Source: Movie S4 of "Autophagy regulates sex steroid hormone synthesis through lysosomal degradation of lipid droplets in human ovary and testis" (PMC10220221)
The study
The authors use cultured human granulosa cells and ovary and testis tissue to test whether autophagy, including autophagy of lipid droplets, takes part in making steroid hormones. They also compare luteinized granulosa cells from IVF patients with normal luteal function (ovulation triggered with hCG) and defective luteal function (triggered with a GnRH analog).

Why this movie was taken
It is the high-magnification live confocal view of primary luteinized granulosa cells from patients with defective luteal function; Movie S2 is the matching view for normal luteal function. Green is BODIPY (lipid), red is LysoTracker (lysosomes), blue is the nuclear stain (Hoechst 33342 in the methods; the figure legend says DAPI). Single panel. The caption lists no hCG or chloroquine treatment. Cells were kept at 37 °C and 5% CO2. Frame interval, total time and scale are not given for the movie.

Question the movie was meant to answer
Where are the lipid and lysosome signals in these cells, and does their position relative to each other change over time?

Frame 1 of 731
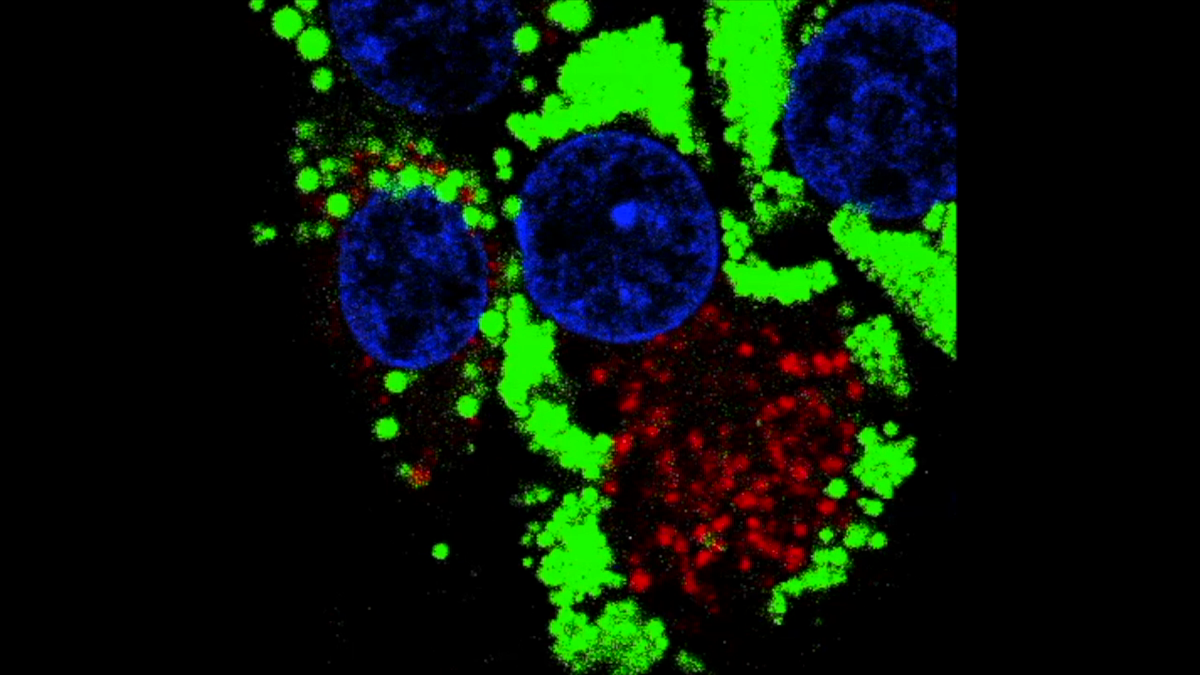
Luteinized granulosa cells make progesterone from cholesterol, part of which they store as cholesteryl ester in lipid droplets. In steroidogenic cells generally, cytosolic lipases can free that cholesterol, or droplets can be delivered to lysosomes by lipophagy and digested by acid lipase; StAR then helps move cholesterol into mitochondria, where CYP11A1 starts steroid synthesis. These cells come from patients with defective luteal function, in whom a GnRH-analog trigger typically gives a shorter LH surge than hCG. The movie asks whether droplets and acidic organelles meet.

At the start, the cells hold a large lipid store, and the two compartments are mostly apart. In the central cell, LysoTracker-positive organelles crowd a territory beside the round nucleus, while BODIPY-positive droplets pack into dense clusters around its edge and against the nucleus; only a rare spot within the territory carries both signals. Cell borders are unlabelled, so some clusters may belong to neighbours. The adjacent cell with the smaller oval nucleus differs: its droplets are mostly separate, its lysosomes fewer and dimmer, and several touch or partly overlap droplets at one nuclear pole. Those contacts could be docking, lipophagy or chance proximity within the optical section. BODIPY is saturated in the clusters, which may exaggerate their fusion, and one frame cannot show turnover.

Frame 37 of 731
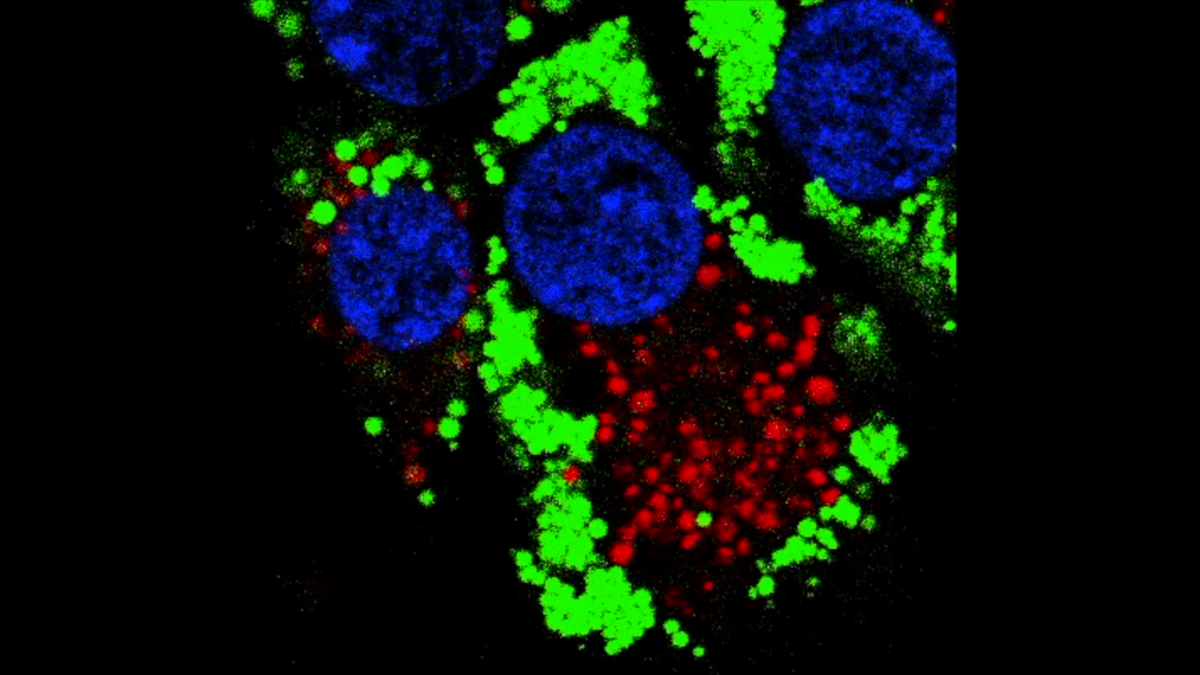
The two compartments stay largely apart, but individual organelles move and meet at their boundary. Beside the central nucleus, a spot carrying both signals appears at the tip of a droplet cluster. Next, a LysoTracker-only organelle lies just off that cluster, and later a second, larger one sits below it along the nuclear edge. If this is the same lysosome, it touched or passed over the droplets and left without visible digestion, more like transient contact than completed lipophagy. By the end, another lysosome has appeared within the droplet chain on the central cell's opposite flank.

Deeper in the lysosome territory, the spot I called double-labelled resolves into a compact BODIPY droplet, so its mixed signal was probably a droplet partly out of plane.

Several clusters dim and break into separate droplets, but nuclear rims soften and lysosomes look rounder and brighter at the same time. A focal shift, perhaps with BODIPY bleaching, explains this better than rapid lipid consumption or lysosome growth.

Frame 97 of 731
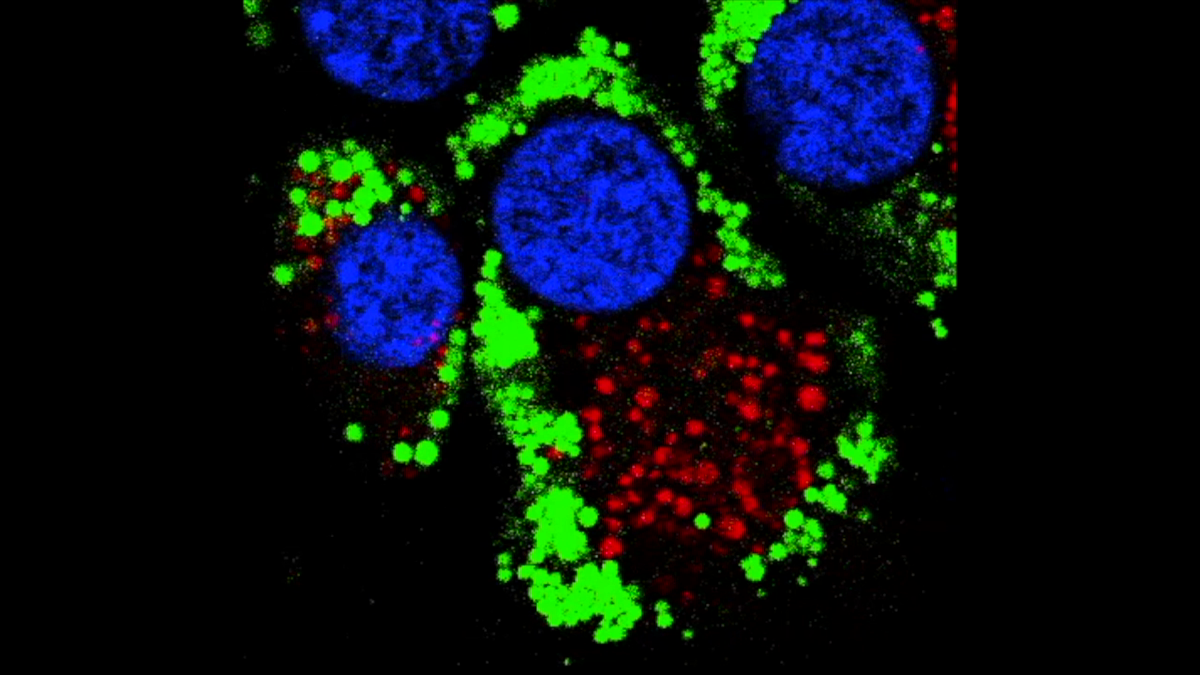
The lipid store and the lysosomes keep their separate territories, and little here looks like lipid being consumed. The clearest movement is in the small neighbour: its nucleus slides about 1.2 µm away from its lysosome-rich pole in five minutes (clock and scale from the matching low-magnification movie), while the other nuclei drift slightly the opposite way. Stage drift cannot move nuclei in opposite directions, so this is the nucleus repositioning, the cell deforming, or a tilted nucleus being cut at a new level. Droplets appear at the pole it leaves, where there is now more room.

Focus is changing as well: the small nucleus loses about a tenth of its section, the right-hand nucleus shows a notch, and the central cell's droplet clusters thin into chains while new droplets line its nuclear edge. Such opposite changes fit a moving optical section better than lipolysis. LysoTracker spots now overlying the small nucleus probably lie above or below it, or in a fold.

The contacts show no digestion. Lysosomes persist beside the central nucleus without clear BODIPY signal, the one wedged in the droplet chain dims but stays, and the lone droplet among the lysosomes keeps its size. The small cell's pole remains the likeliest site for lipophagy, but its overlaps are unresolved.

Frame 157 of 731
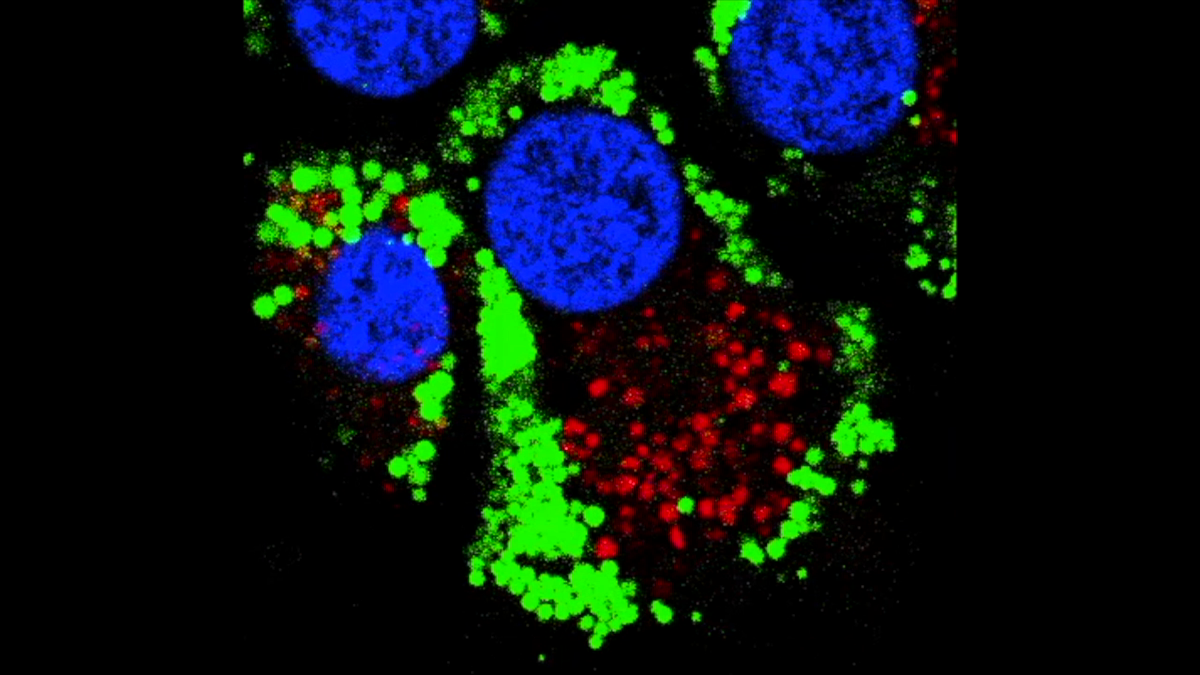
The small neighbour now gives the clearest case of the two compartments mixing. Its nucleus keeps withdrawing from its lysosome-rich pole, about 0.9 µm more in five minutes while the central nucleus stays nearly still, and a second droplet group fills in on the side facing the central cell, first a droplet or two, then a packed cluster. Lysosomes stay hemmed in between the groups. Local transport into the space left by the nucleus may gather these droplets, but many probably enter the optical section from another depth: the central cell's cap thins meanwhile, and the right-hand nucleus has lost its notch.

Along the small nucleus's outer flank, small puncta carry both LysoTracker and BODIPY signal, one recognisable through several steps. Since bright droplets show no LysoTracker signal, simple BODIPY bleed-through is unlikely; lysosomes holding lipid would fit, as would autofluorescent lipofuscin or unresolved neighbours.

In the central cell, lysosomes shuffle within their territory and some abut the flanking droplets, whose gaps have filled in. The wedged lysosome is no longer distinguishable, whereas the lone droplet persists unchanged. Nothing shows a droplet being engulfed or shrinking.

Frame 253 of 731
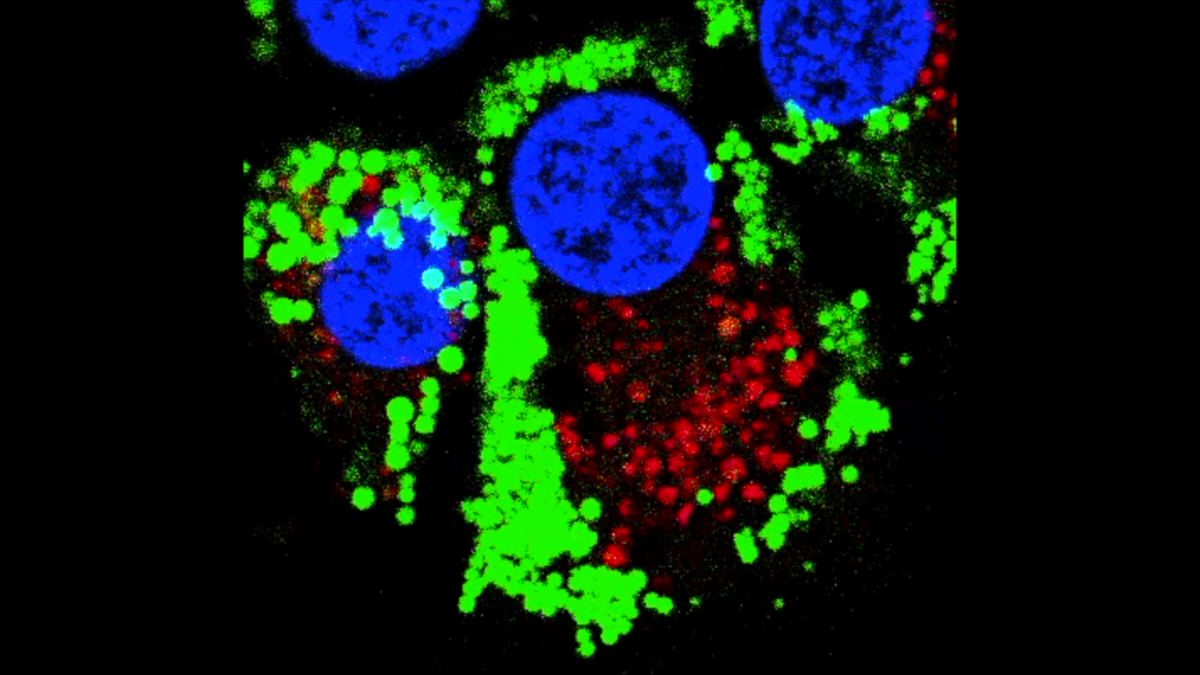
The small neighbour's nucleus reverses direction. Having kept withdrawing from its lysosome-rich pole for a few minutes, it turns and slides back about 2 µm in the last four, and its section grows by about a quarter. Droplets that had lined its edge end up over the Hoechst signal, but they hardly move themselves: the nucleus slides beneath them and widens. They therefore probably lie over or indent the nuclear surface rather than inside it. The packed group facing the central cell opens into separate droplets meanwhile, and the lower group resolves into a chain of round droplets.

Focus is changing too, since the right-hand nucleus loses about a quarter of its section as droplets appear beneath it. BODIPY signal fills in across several cells, arguing against bleaching as the main cause of the earlier dimming; continued dye uptake could contribute.

The central nucleus may be rotating: a Hoechst-poor patch, probably nucleolar, shifts from its side toward its lower edge, though changing depth could mimic this.

A few central-cell lysosomes now show speckled BODIPY signal, most clearly one near the nucleus, already hinted at earlier. This could be lipid being processed, lipofuscin or out-of-focus droplets. The lone droplet, and a second now brighter among the lysosomes, remain intact, so direct droplet digestion is still unseen.

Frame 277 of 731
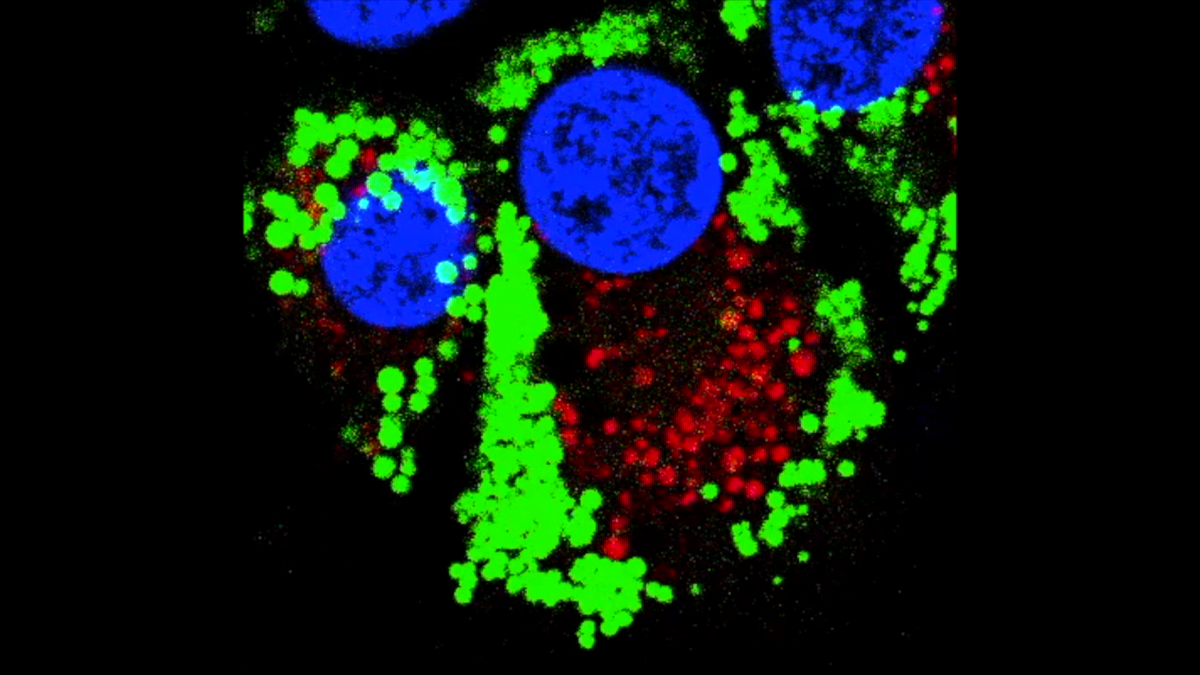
The cells' nuclei shift together while the lysosome territory and lipid stores move much less. In two minutes the small neighbour's nucleus slides about 2.1 µm away from the central lysosome territory and the central nucleus about 1.2 µm, whereas the territory and the largest store follow by only about 0.5 µm. Part of this may be common drift, but the differences cannot be. Cell movement or deformation would fit, though a slow scan or tilted focal drift could contribute. The central nucleus keeps its Hoechst-poor pattern, so it has mainly been displaced.

In the small cell, the nucleus slides past a prominent overlapping droplet and the pair beside it, which lag behind. This supports those droplets lying over or beside the nucleus rather than inside it. The large droplet below is replaced by a smaller, dimmer profile within one step; without lysosomes gathering around it, loss of focus is likelier than digestion.

The central cell's flanking cluster thickens near its nucleus. A speckled double-signal lysosome persists close by, suggesting a stable lipid-bearing or lipofuscin-containing compartment, while both droplets among the lysosomes remain intact. Contact persists without visible lipophagy.

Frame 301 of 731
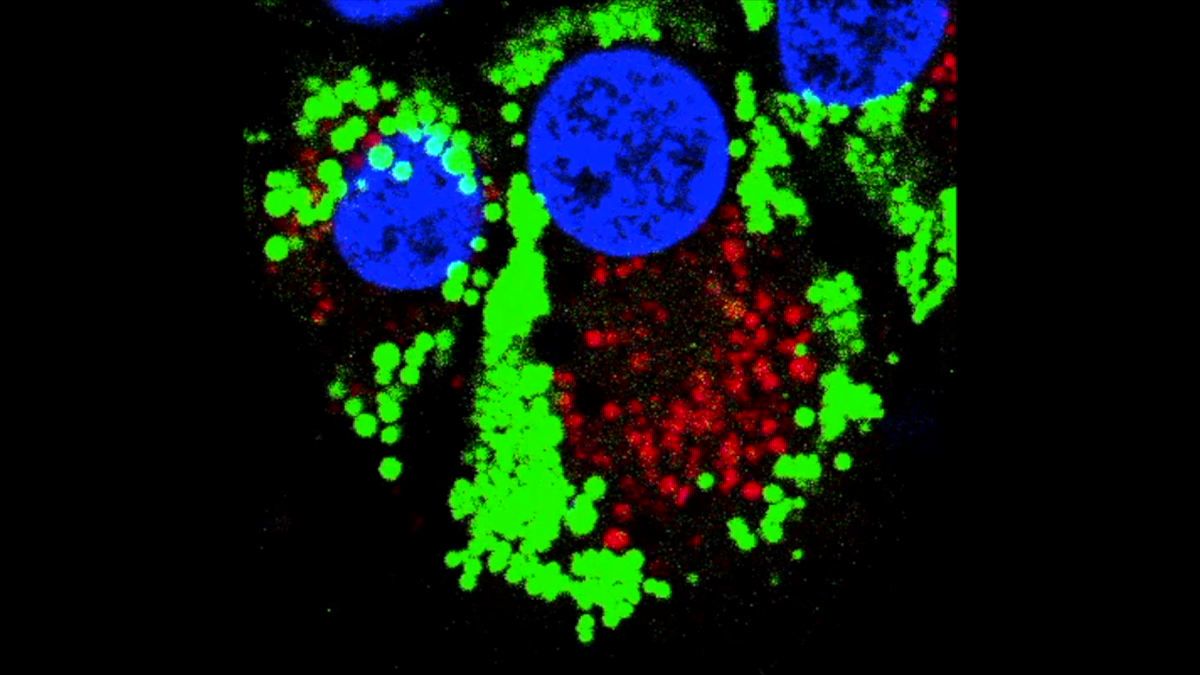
The cells keep shifting the same way, with the small neighbour still leading: its nucleus travels about 2 µm in two minutes, twice as far as the central one, while the large droplet clusters lag. The nuclear sections hardly change size, so movement continuing in one direction fits cell shortening or repositioning better than random jitter or a large focal shift.

Around the small nucleus, the droplets behave as two populations. Those capping its lysosome-rich pole travel with it, so they are probably held around the nucleus by cytoplasm or cytoskeleton. The prominent droplet at the opposite side lags and now only partly overlaps the rim, beside its group, further evidence that it was never inside the nucleus. The flanking cluster's narrow tip advances along the central nucleus and touches its edge.

Lysosomes reshuffle locally but remain largely separate from the droplet stores. Speckled BODIPY signal persists in a few, and both droplets among them remain, the upper one abutting a large lysosome. Contact still shows no engulfment or progressive shrinkage.

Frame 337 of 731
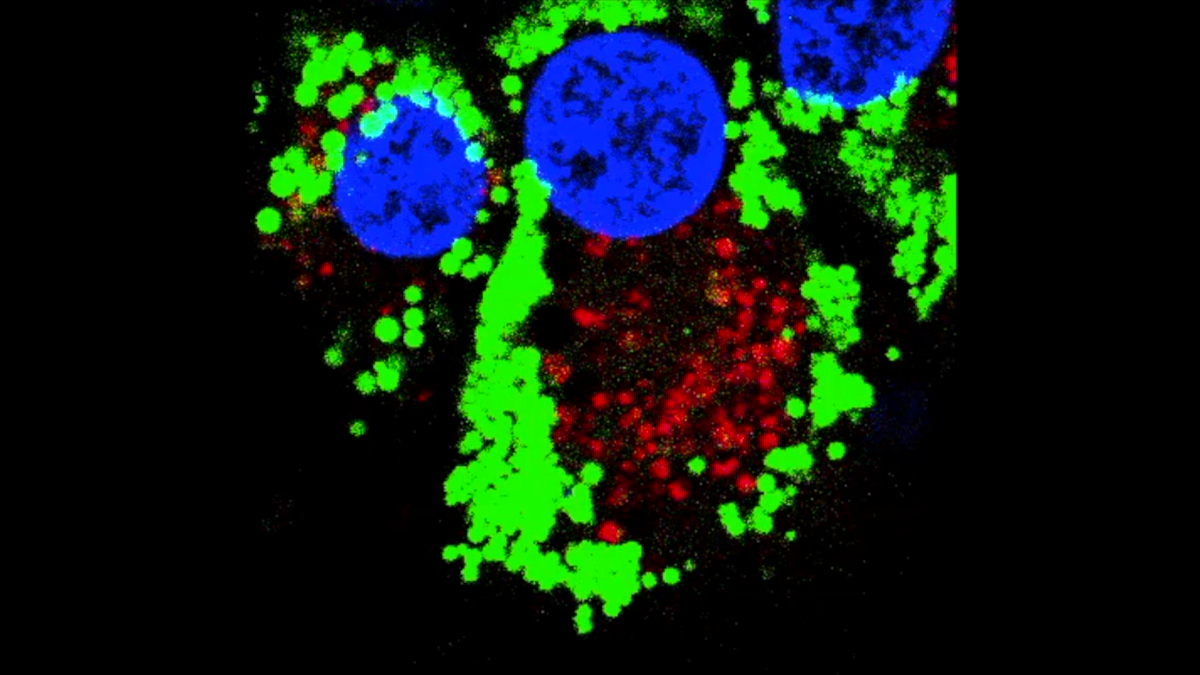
The cells keep shifting in the same direction, but now as more connected units. The small neighbour's nucleus still travels about twice as far as the central one, yet its lower droplet group follows more closely. The lysosome territory moves with the central nucleus, while the lowest droplet clusters lag. This suggests cytoplasmic coupling, though focal drift may add to it. Repeated images create apparent pauses that are not cellular.

Two droplets overlying the small nucleus become adjacent near its pole without visibly coalescing, and the prominent droplet opposite clears the Hoechst signal entirely, showing it lay outside the nucleus.

At the flanking cluster's edge, a lysosome becomes larger in section and speckled with BODIPY; another mixed punctum sharpens beside a droplet between the two nuclei. These could be lipid-bearing lysosomes, but overlap or lipofuscin remains possible. Both droplets among the central lysosomes move with them intact, the upper still touching a lysosome, so sustained contact again brings no visible digestion.

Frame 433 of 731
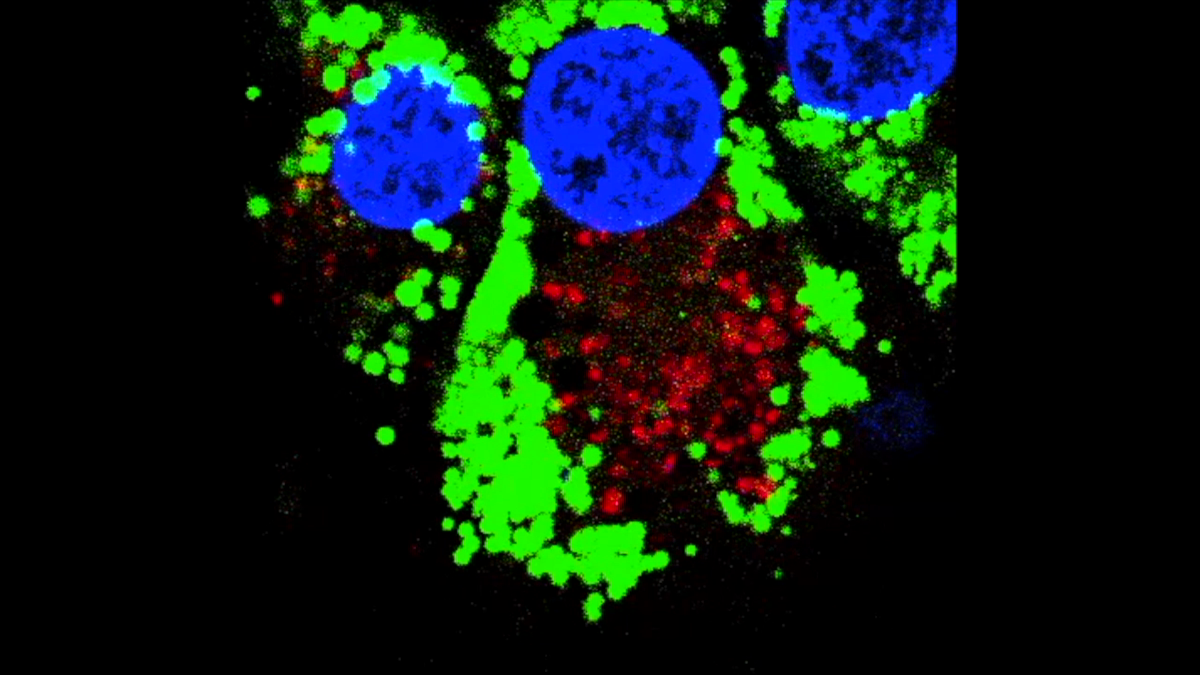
The cells are no longer shifting as one sheet. The small neighbour's nucleus keeps sliding in its earlier direction at almost constant size, the central nucleus barely follows, and the right-hand nucleus extends slightly the other way. Independent cell repositioning explains this better than uniform drift, but a faint Hoechst patch strengthening beyond the central cell's outer droplets suggests another nucleus entering the section, so depth is also changing.

Around the small nucleus, a droplet pair comes to rest against its trailing edge, perhaps carried along with it. At its outer flank the packed droplets thin while mixed LysoTracker/BODIPY puncta stand out more. Lipophagy could do this, but so could droplets leaving focus and exposing existing lipid-bearing or lipofuscin-containing lysosomes.

In the central cell, lysosomes gather against the outer droplets while the lowest one draws away from its cluster. The speckled lysosome beside the flanking cluster loses its distinct mixed signal. The lower lone droplet stays intact, so contacts change without visible digestion.

